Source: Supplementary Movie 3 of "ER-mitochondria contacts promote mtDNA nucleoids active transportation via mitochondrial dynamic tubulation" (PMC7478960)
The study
The authors use live-cell super-resolution imaging of cultured mammalian cells to ask how nucleoids, the protein-packaged clusters of mitochondrial DNA, come to be distributed through the mitochondrial network, and whether thin tubules that extend from mitochondria, contacts with the ER and motor-linked proteins play a part.

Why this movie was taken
It follows a nucleoid within the existing mitochondrial network of an untreated Cos-7 cell. Single panel. TOM20-GFP (green) marks the mitochondrial outer membrane; TFAM-mCherry (shown magenta to white) marks nucleoids. The yellow arrowhead marks the nucleoid being followed. Imaged by grazing incidence structured illumination microscopy (about 97 nm resolution) near the base of the cell, in a single focal plane; the methods give one image per second for up to 2 min for this kind of recording. The printed clock runs from 00:00 to 01:12, its units unlabelled but probably min:s. Scale bar 2 µm.

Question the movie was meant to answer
How does the marked nucleoid behave over time relative to the mitochondrion that contains it?

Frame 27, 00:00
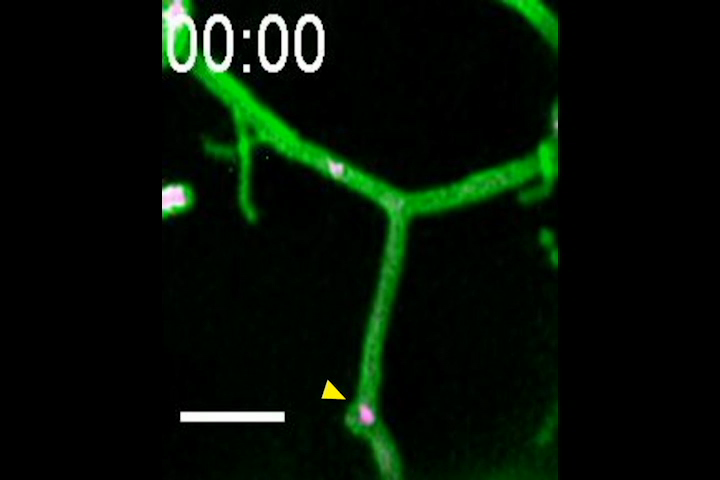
Mitochondria in this Cos-7 cell form a branched network, and the mtDNA they need for respiratory-chain subunits lies in the matrix, packaged by TFAM into nucleoids. A nucleoid is therefore enclosed by two membranes, and in other work it is found associated with the inner membrane and often near ER contacts. It could change position by being carried along with its mitochondrion, by jiggling within the matrix, or by being pulled along the tubule, perhaps through motors acting from outside across both membranes. This movie can help separate these, because TOM20 reports the container and TFAM the contents; ER, microtubules and motors are unlabelled.

At the start, three mitochondrial tubules meet at a Y-junction. The marked nucleoid, a compact TFAM focus, lies roughly 4 µm down the descending branch, next to a small TOM20-positive side bulge that may be a budding tubule or a folded bit of membrane. A second nucleoid sits in another arm, about 1.3 µm from the junction, and makes a useful internal reference. Weak TFAM signal at the junction and along the arms could be diffuse protein or channel background. A thin side tubule farther up the network contains no evident nucleoid, so outer membrane can extend without mtDNA. One frame cannot reveal motion.

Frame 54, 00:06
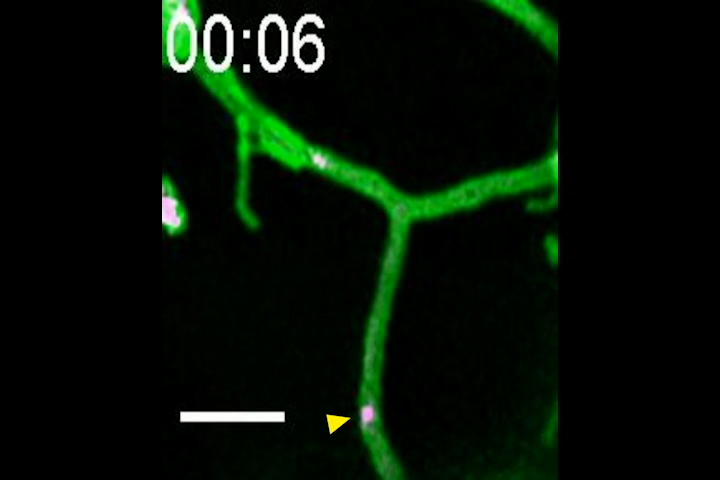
Over these six seconds the marked nucleoid makes no net progress along its tubule. It stays about 4 µm from the Y-junction with sub-0.2 µm jitter, as expected for a focus held at the inner membrane or confined in crowded matrix. The TOM20-positive bulge beside it is gone within the first second, probably flattened back into the tubule (or out of focus), yet the nucleoid stays put, so this membrane change did not displace it.

The second nucleoid is not a fixed reference, as I had suggested: it moves back and forth, ending about 0.5 µm farther from the junction, partly because the junction itself shifts. Its striped look at 00:05 may reflect movement during SIM acquisition.

Farther along that arm, a thin, nucleoid-free horizontal tubule retracts by about 00:03 as outer membrane thickens into a blunt lobe alongside the arm. Recoil of the tubule after losing a motor or ER attachment is one possibility, but neither is labelled.

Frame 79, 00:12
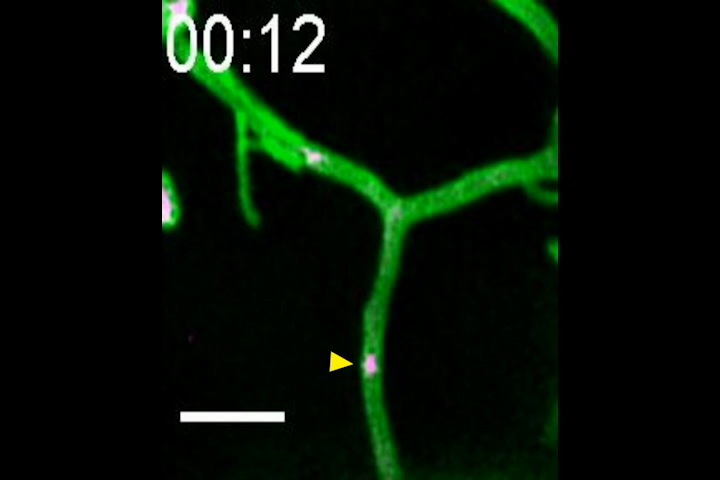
The marked nucleoid now travels: it covers about 0.9 µm toward the Y-junction in six seconds, cutting its distance from roughly 4 to 3 µm. The TFAM focus stays compact and advances at nearly every one-second step, averaging about 0.15 µm/s. This consistent direction suggests pulling along the tubule rather than random jiggling, though one short run does not exclude chance or matrix flow. The confinement seen earlier was therefore temporary.

The run begins as the tubule changes shape. The kink in the branch at the nucleoid's starting place straightens between 00:06 and 00:08, so release of a lateral hold on the tubule may have freed the nucleoid too; neither a tether nor its loss is visible. A new bend forms nearer the junction by 00:09–00:10 and barely moves while the nucleoid closes on it. The junction shifts only about 0.1 µm, mostly sideways, so whole-network drift cannot explain the run. TOM20 coats the branch too evenly to reveal whether membrane slid partly along with its contents.

The second nucleoid moves back and forth but ends almost where it began, about 1.8 µm from the junction, so neighbouring nucleoids behave independently. A motor coupled across both membranes could probably pull one selectively, but none is labelled.

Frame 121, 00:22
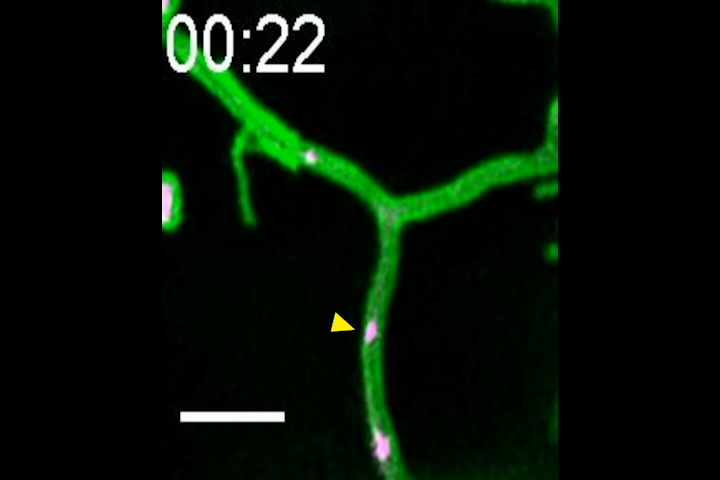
The marked nucleoid keeps heading toward the Y-junction but now in a stop-and-go manner. It gains about 0.6 µm in ten seconds, ending roughly 2.3 µm from the junction. It pauses until about 00:13, steps forward, pauses again near 00:18–00:21, then resumes. This slows its average to about 0.06 µm/s, yet it retains nearly all its gains, which fits intermittent pulling against matrix or inner-membrane drag better than free jiggling.

A third nucleoid enters the view from the far end of the same branch at 00:19–00:20 and heads the same way, but out of step. It advances about 0.35 µm between 00:20 and 00:21, while the marked one is paused; the marked one then steps about 0.2 µm by 00:22, while the third is still. Neighbours in one branch therefore move separately, as does the second nucleoid, which only jitters about 1.9 µm from the junction in its own arm. A flow or membrane slide shared along the branch should have moved both together, so forces or holds acting on each nucleoid are likelier. The marked focus and, more strongly, the third lengthen along the tubule by 00:21–00:22, through stretching or movement during SIM acquisition.

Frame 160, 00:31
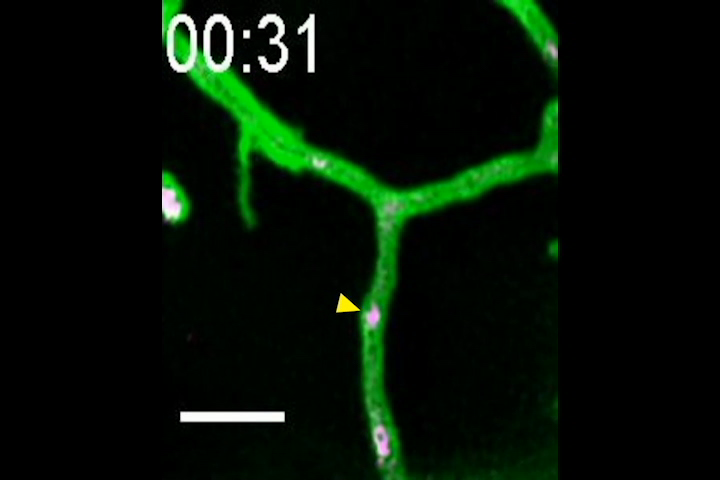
The marked nucleoid is still moving up its tubule, but its gains are now small and partly reversible. It holds until 00:23, then steps about 0.2 µm at 00:24 and creeps on, closing from about 2.4 to 2.0 µm from the Y-junction by 00:28. The gap then reopens to about 2.2 µm, at least half of it because the junction itself shifts away. Pulling may be weakening or intermittent, with elastic inner membrane or matrix resisting; a gain this small could also be confined jitter.

The third nucleoid again moves independently within the same branch. Between 00:23 and 00:26 it retreats while the marked one advances, widening their gap from about 2.2 to 2.7 µm, before returning. Uniform matrix flow or rigid membrane sliding would not separate them this way, so local forces or tethers remain likelier.

A neighbouring tubule, which had swung almost out of view by 00:24–00:26, returns by 00:28 with a TFAM focus inside. There the organelle's own movement probably contributes. The thin side tubule straightens but still holds no visible nucleoid.

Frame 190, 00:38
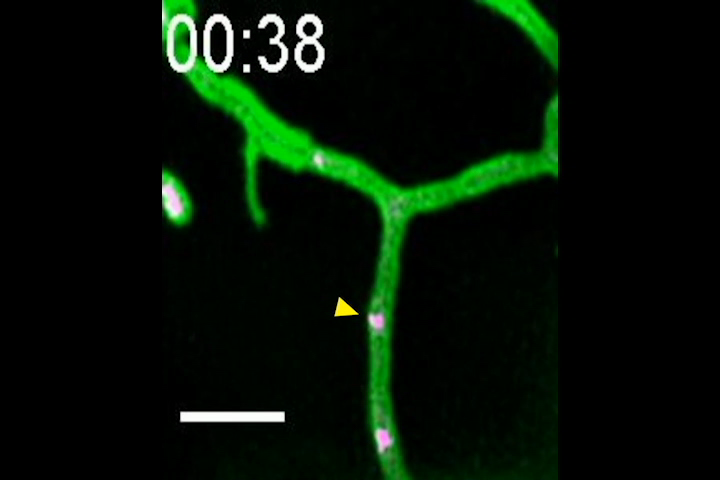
The marked nucleoid has stopped travelling and now holds its place, with only about 0.1 µm of jitter, roughly 2.2 µm from the Y-junction. It keeps its earlier gains, so it is probably confined by inner-membrane attachment or crowded matrix while any pulling force is off or balanced. This also makes the brief approach to 2.0 µm at 00:28 look more like jitter than transport.

The tubule itself still moves: by 00:38 the bends between nucleoid and junction straighten, and the nucleoid shifts sideways by about 0.1 µm with its tubule without clear progress along it. Being carried by the mitochondrion and moving within it are therefore separable here.

The third nucleoid also stays within a few tenths of a micrometre. In the other arm, the second nucleoid darts about 0.3 µm away from the junction at 00:34–00:35, then returns by 00:36, suggesting an elastic tether or local confinement, although random motion could do the same.

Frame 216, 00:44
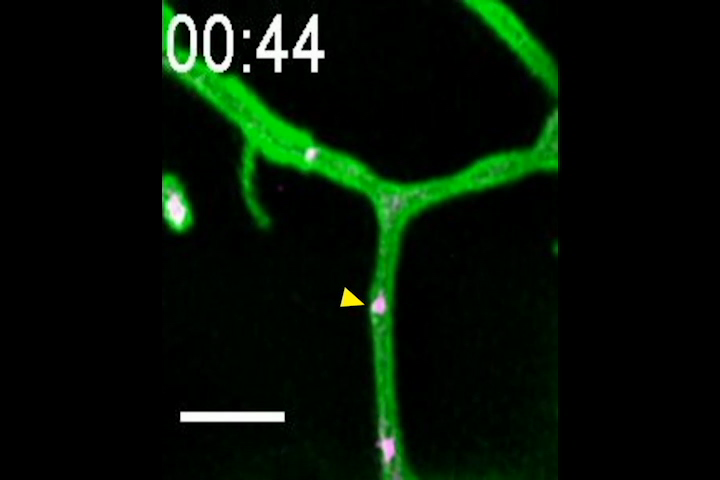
The marked nucleoid inches toward the Y-junction again, so the halt I described looks like a pause rather than an end to travel. Its distance falls from about 2.3 to 2.0 µm in small steps spread across the interval. The junction shifts by less than about 0.1 µm toward or away from it, so most of this is movement within the tubule rather than carriage by the mitochondrion. A gain of 0.2–0.3 µm only modestly exceeds the earlier jitter, and 2.0 µm merely matches the approach at 00:28, so renewed pulling is only tentative.

The third nucleoid holds until 00:42, then slips about 0.2 µm the other way, widening the gap from about 2.3 to 2.7 µm. This again argues against uniform matrix flow along the branch; separate forces on each nucleoid, or local stretching of the tubule between them, could explain it.

In the other arm, the second nucleoid moves about 0.4 µm away from the junction by 00:41 and has come about two-thirds of the way back by 00:44. This second, less complete out-and-back excursion favours elastic or local confinement over transport there, though it may also be drifting.

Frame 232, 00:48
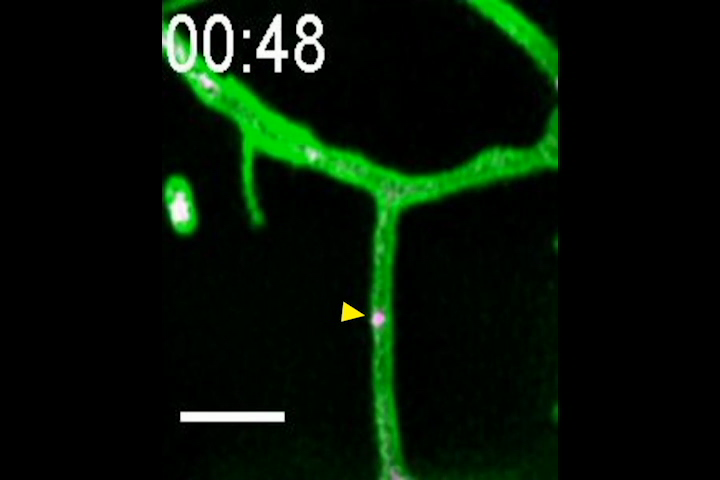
The marked nucleoid now slips back, away from the Y-junction, in small steps each second that total about 0.27 µm. The junction shifts about 0.2 µm the opposite way, so their separation grows from about 2.0 to 2.5 µm and only part of that is movement of the nucleoid itself. The tentative renewed pulling I described is therefore not supported, although most of the early run is retained. Its TFAM focus lengthens along the tubule at 00:45–00:46 and is round again by 00:48, through brief stretching or movement during acquisition.

The third nucleoid recedes the same way but faster, at least 0.5 µm, reaching the edge of view by 00:47. Both nucleoids moving away as the junction rises suggests this branch is stretching or its inner membrane sliding, with unequal local coupling; opposing motors could also do this.

In the other arm, the second nucleoid darts about 0.3 µm toward the junction at 00:45 and is back near its earlier place by 00:48, again favouring confinement, although the junction's own shift leaves it slightly closer. Farther out, TFAM foci show from 00:45. The printed clock covers part of that arm, so they may have moved out from beneath it rather than newly arrived or come into focus.

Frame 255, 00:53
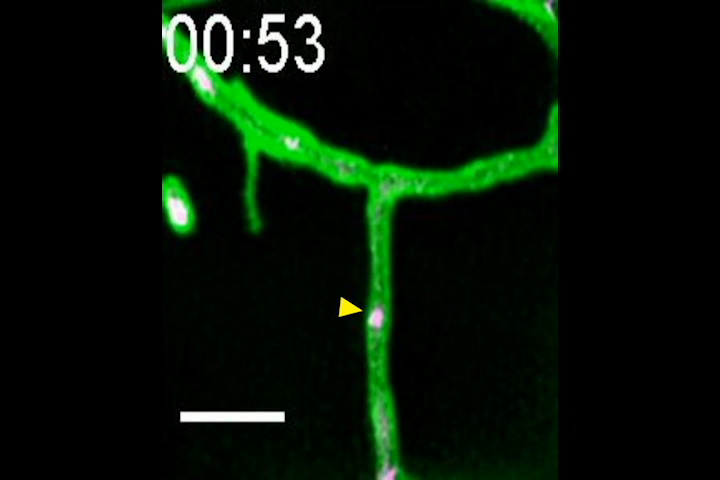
The marked nucleoid stays confined, with no lasting progress along its tubule. It edges about 0.15 µm toward the Y-junction by 00:52, then returns by 00:53. The junction meanwhile shifts about 0.2 µm, so their separation still grows slightly, to about 2.6 µm. This tension or stretching of the branch changes the spacing without dragging the nucleoid along, consistent with a local hold in the matrix or inner membrane. Its TFAM focus is again lengthened along the tubule from 00:51.

A focus reappears at the far edge of this branch by 00:50–00:51. It is probably the third nucleoid returning, in which case its retreat was not sustained export, but it left the view at 00:49, so another nucleoid cannot be excluded.

In the other arm, the second nucleoid steps about 0.3 µm away from the junction by 00:49 and then largely stays there, a less complete return than in earlier excursions.

In the neighbouring tubule, a TFAM focus moves about 1 µm between 00:51 and 00:53 as its tubule shifts. Carriage by the organelle probably contributes, though movement within it cannot be excluded.

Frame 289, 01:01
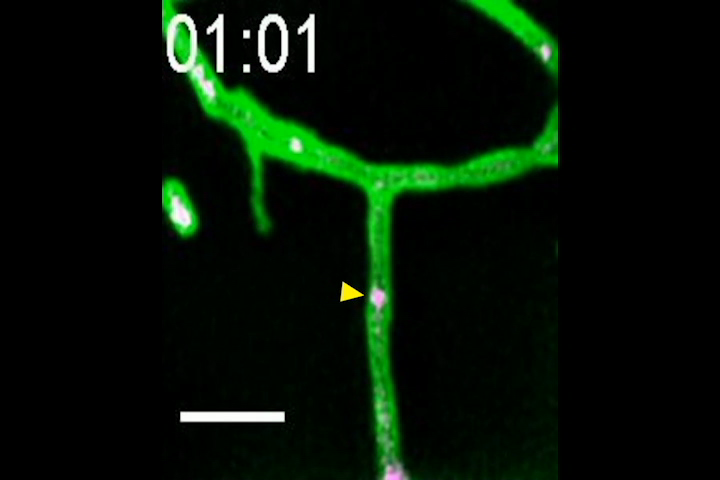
The marked nucleoid makes an abrupt step toward the Y-junction and then holds its new place. Nearly all of the roughly 0.4 µm gain comes between 00:53 and 00:54. The junction barely moves, so the nucleoid has moved within its tubule, and it then stays within about 0.1 µm through 01:01. It is now about 2.2 µm from the junction, near its 00:31–00:38 position. It has therefore recovered ground lost since, and the local hold I inferred at 00:53 was brief. A short motor pull and re-anchoring would fit, but so would elastic recoil to an earlier attachment site; one step cannot decide.

The third nucleoid hovers at the edge of view without a matching step, again arguing against uniform matrix flow.

In the other arm, the second nucleoid jitters by about 0.25 µm without progress. Farther out, an elongated TFAM focus resolves by 00:55 into two adjoining foci, which may simply be neighbouring nucleoids rather than a division. The thin side tubule persists without a visible nucleoid.

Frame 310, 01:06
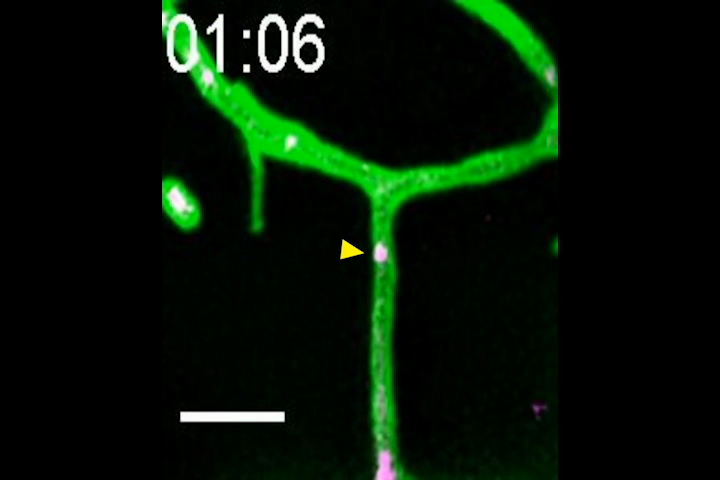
The marked nucleoid begins a second sustained run toward the Y-junction, covering about 0.85 µm in five seconds, or roughly 0.17 µm/s, much like the first run. It steps by 01:02 and again by 01:03, pauses at 01:04, then advances through 01:05–01:06. The junction shifts only about 0.1 µm toward it, so most of the gap closing, from 2.2 to 1.3 µm, is travel within the tubule. It passes its earlier closest approach of 2.0 µm, so recoil to a site it had already occupied in this movie cannot explain this run. Intermittent pulling in one direction, probably by motors coupled across the membranes, fits better, though neither motors nor microtubules are labelled.

The TFAM focus elongates or breaks up at 01:02 and 01:05, during steps, and is compact when paused, favouring movement during SIM acquisition over lasting stretch or division.

TFAM signal at the far end of the branch edges at most 0.3–0.4 µm the same way by 01:03 and then stalls, and the second nucleoid only jitters, so any shared flow explains little of this travel. That far signal is now larger than the third nucleoid was, although cut by the edge of view, so it may include others.

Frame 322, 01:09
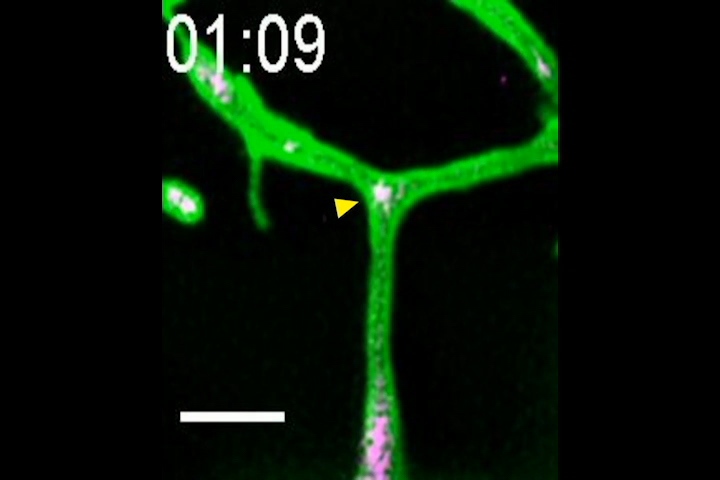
The marked nucleoid completes its trip up the branch and enters the Y-junction, where it could next go into either arm. It gains only about 0.1 µm by 01:07, then jumps roughly 0.9 µm by 01:08 and settles inside the junction by 01:09. The junction shifts by little more than 0.1 µm, so the nucleoid moves relative to the network, several times faster than in either earlier run. Its TFAM signal is striped and spread across the junction at 01:08, then compact again, as expected if it moved during SIM acquisition; no focus remains behind, so division is unlikely.

This jump coincides with a large movement of the branch itself. Between 01:06 and 01:08 the far end broadens as a wider, TFAM-rich stretch of mitochondrion pushes in, its widening front advancing more than 1 µm, while the outer membrane at the junction also fans out. In the same second as the jump, the far TFAM front advances about 0.4 µm or more toward the junction, and it continues by 01:09. A surge of membrane or matrix along the branch could therefore have helped sweep the nucleoid forward, as could a motor pull or sudden release from a tether. The independence seen earlier does not hold here, so this jump is weaker evidence for selective pulling than the slower runs. The second nucleoid, in the other arm, only jitters.

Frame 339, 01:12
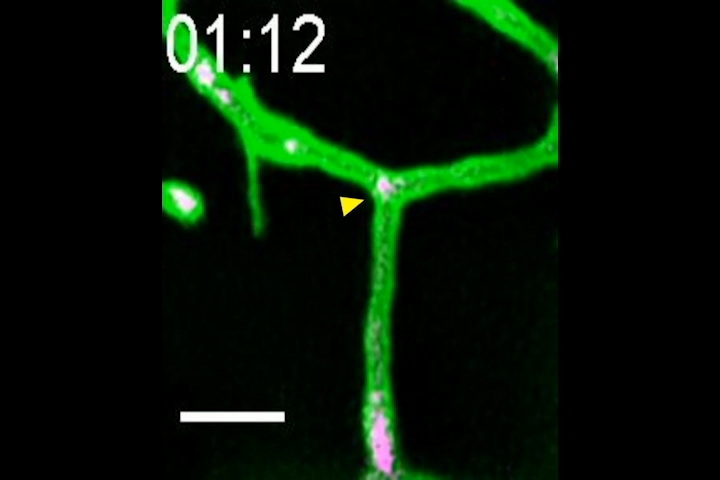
The marked nucleoid now stays at the Y-junction, wavering by only about 0.2 µm and entering neither arm. Its TFAM focus breaks into stripes at 01:10, probably from movement during acquisition, and is compact again by 01:11. A junction offers more membrane to bind and competing directions of pull, so holding here is plausible, but three seconds cannot distinguish a new anchor from a pause.

Over 72 seconds it has travelled roughly 4 µm through an existing tubule, in short runs separated by pauses and partial slips, while the junction moved far less. For the slower runs this favours intermittent directed transport over carriage by the mitochondrion, though the motor remains a guess; the last jump, made as the branch broadened, may owe more to membrane or matrix movement.

The TFAM signal at the far end of the branch stays just over 1 µm long with a small focus ahead of it, and is about three times the third nucleoid's earlier signal. It is therefore probably several nucleoids brought into view with the wider tubule, and the third nucleoid can no longer be told apart. In the other arm, the second nucleoid returns to its place after a striped moment. Farther out, the TFAM signal resolves into two foci about 0.6 µm apart, probably neighbours separating rather than dividing mtDNA.

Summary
In this Cos-7 cell, mtDNA nucleoids lie inside a branched mitochondrial network whose tubules bend and shift around them. Two membranes separate a nucleoid from the cytoskeleton, so any outside pull must be transmitted across both.

The marked TFAM focus began about 4 µm down one branch and stayed there until 00:06. As the kink there straightened, it ran 0.9 µm toward the Y-junction by 00:12 and, in stop-and-go steps, reached 2.3 µm from the junction by 00:22. From 00:23 to 01:01 it mostly held between 2.0 and 2.6 µm, with small slips and a 0.4 µm step at 00:53–00:54, while bending and junction movement altered the spacing. A second run (01:01–01:06) brought it to 1.3 µm. A rapid jump by 01:08, in the same moments as a wider stretch of mitochondrion pushed into the far end of the branch, carried it into the junction, where it stayed through 01:12. The second nucleoid mostly moved back and forth in its own arm, and the third moved out of step with the marked one before it left view. The slower runs suggest intermittent pulling against local confinement, probably by motors, though none is labelled.

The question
The marked nucleoid moves along the inside of its mitochondrion, rather than simply being carried by it. It covers about 4 µm of existing tubule toward the junction, in bursts separated by pauses and partial slips, and remains within TOM20-bounded membrane throughout. The movie answers this clearly for this nucleoid: comparing 00:00, 00:22, 01:01 and 01:12 shows the gap to the junction closing, while the junction itself wanders by at most about 0.6–0.7 µm and ends 0.4–0.5 µm from its start. The cause is answered only partly. Runs at 00:06–00:12 and 01:01–01:06 favour directed pulling, but inner-membrane sliding, local matrix flow, tether release or chance remain possible. The 01:07–01:08 jump coincides with large movement of the branch, so a surge of membrane or matrix is a serious alternative there. One nucleoid cannot show how common this is.

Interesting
The second nucleoid makes out-and-back excursions of 0.3–0.4 µm (00:34–00:36, and a less complete one at 00:38–00:44), while the marked one holds or creeps, yet it ends about 0.6 µm farther from the junction than it began. This could mean an elastic inner-membrane tether or a cage of cristae that itself shifts. Moderately sure of the returns, unsure of the cause. Track many nucleoids with a cristae dye, and again after MICOS loss.

Along the second nucleoid's arm, outer membrane lying as a separate lobe beside the tubule at 00:22 appears as one broad profile by 01:12. This could be fusion, flattening or close apposition. Low confidence, because one focal plane cannot separate them. Test with volumetric imaging and photoactivated matrix GFP, which would spread if matrices had merged.

TFAM signal at the far end of the marked branch is a compact focus at 00:26 and 00:35, but just over 1 µm long, with a small focus ahead and about three times the signal, at 01:12. Several nucleoids have probably come into view with the wider tubule, or gathered there; one stretched or replicating nucleoid is less likely. Low confidence: the focus left the view in between, and movement smears SIM images. Test with a wider field, DNA dye and EdU or POLG2 labelling.

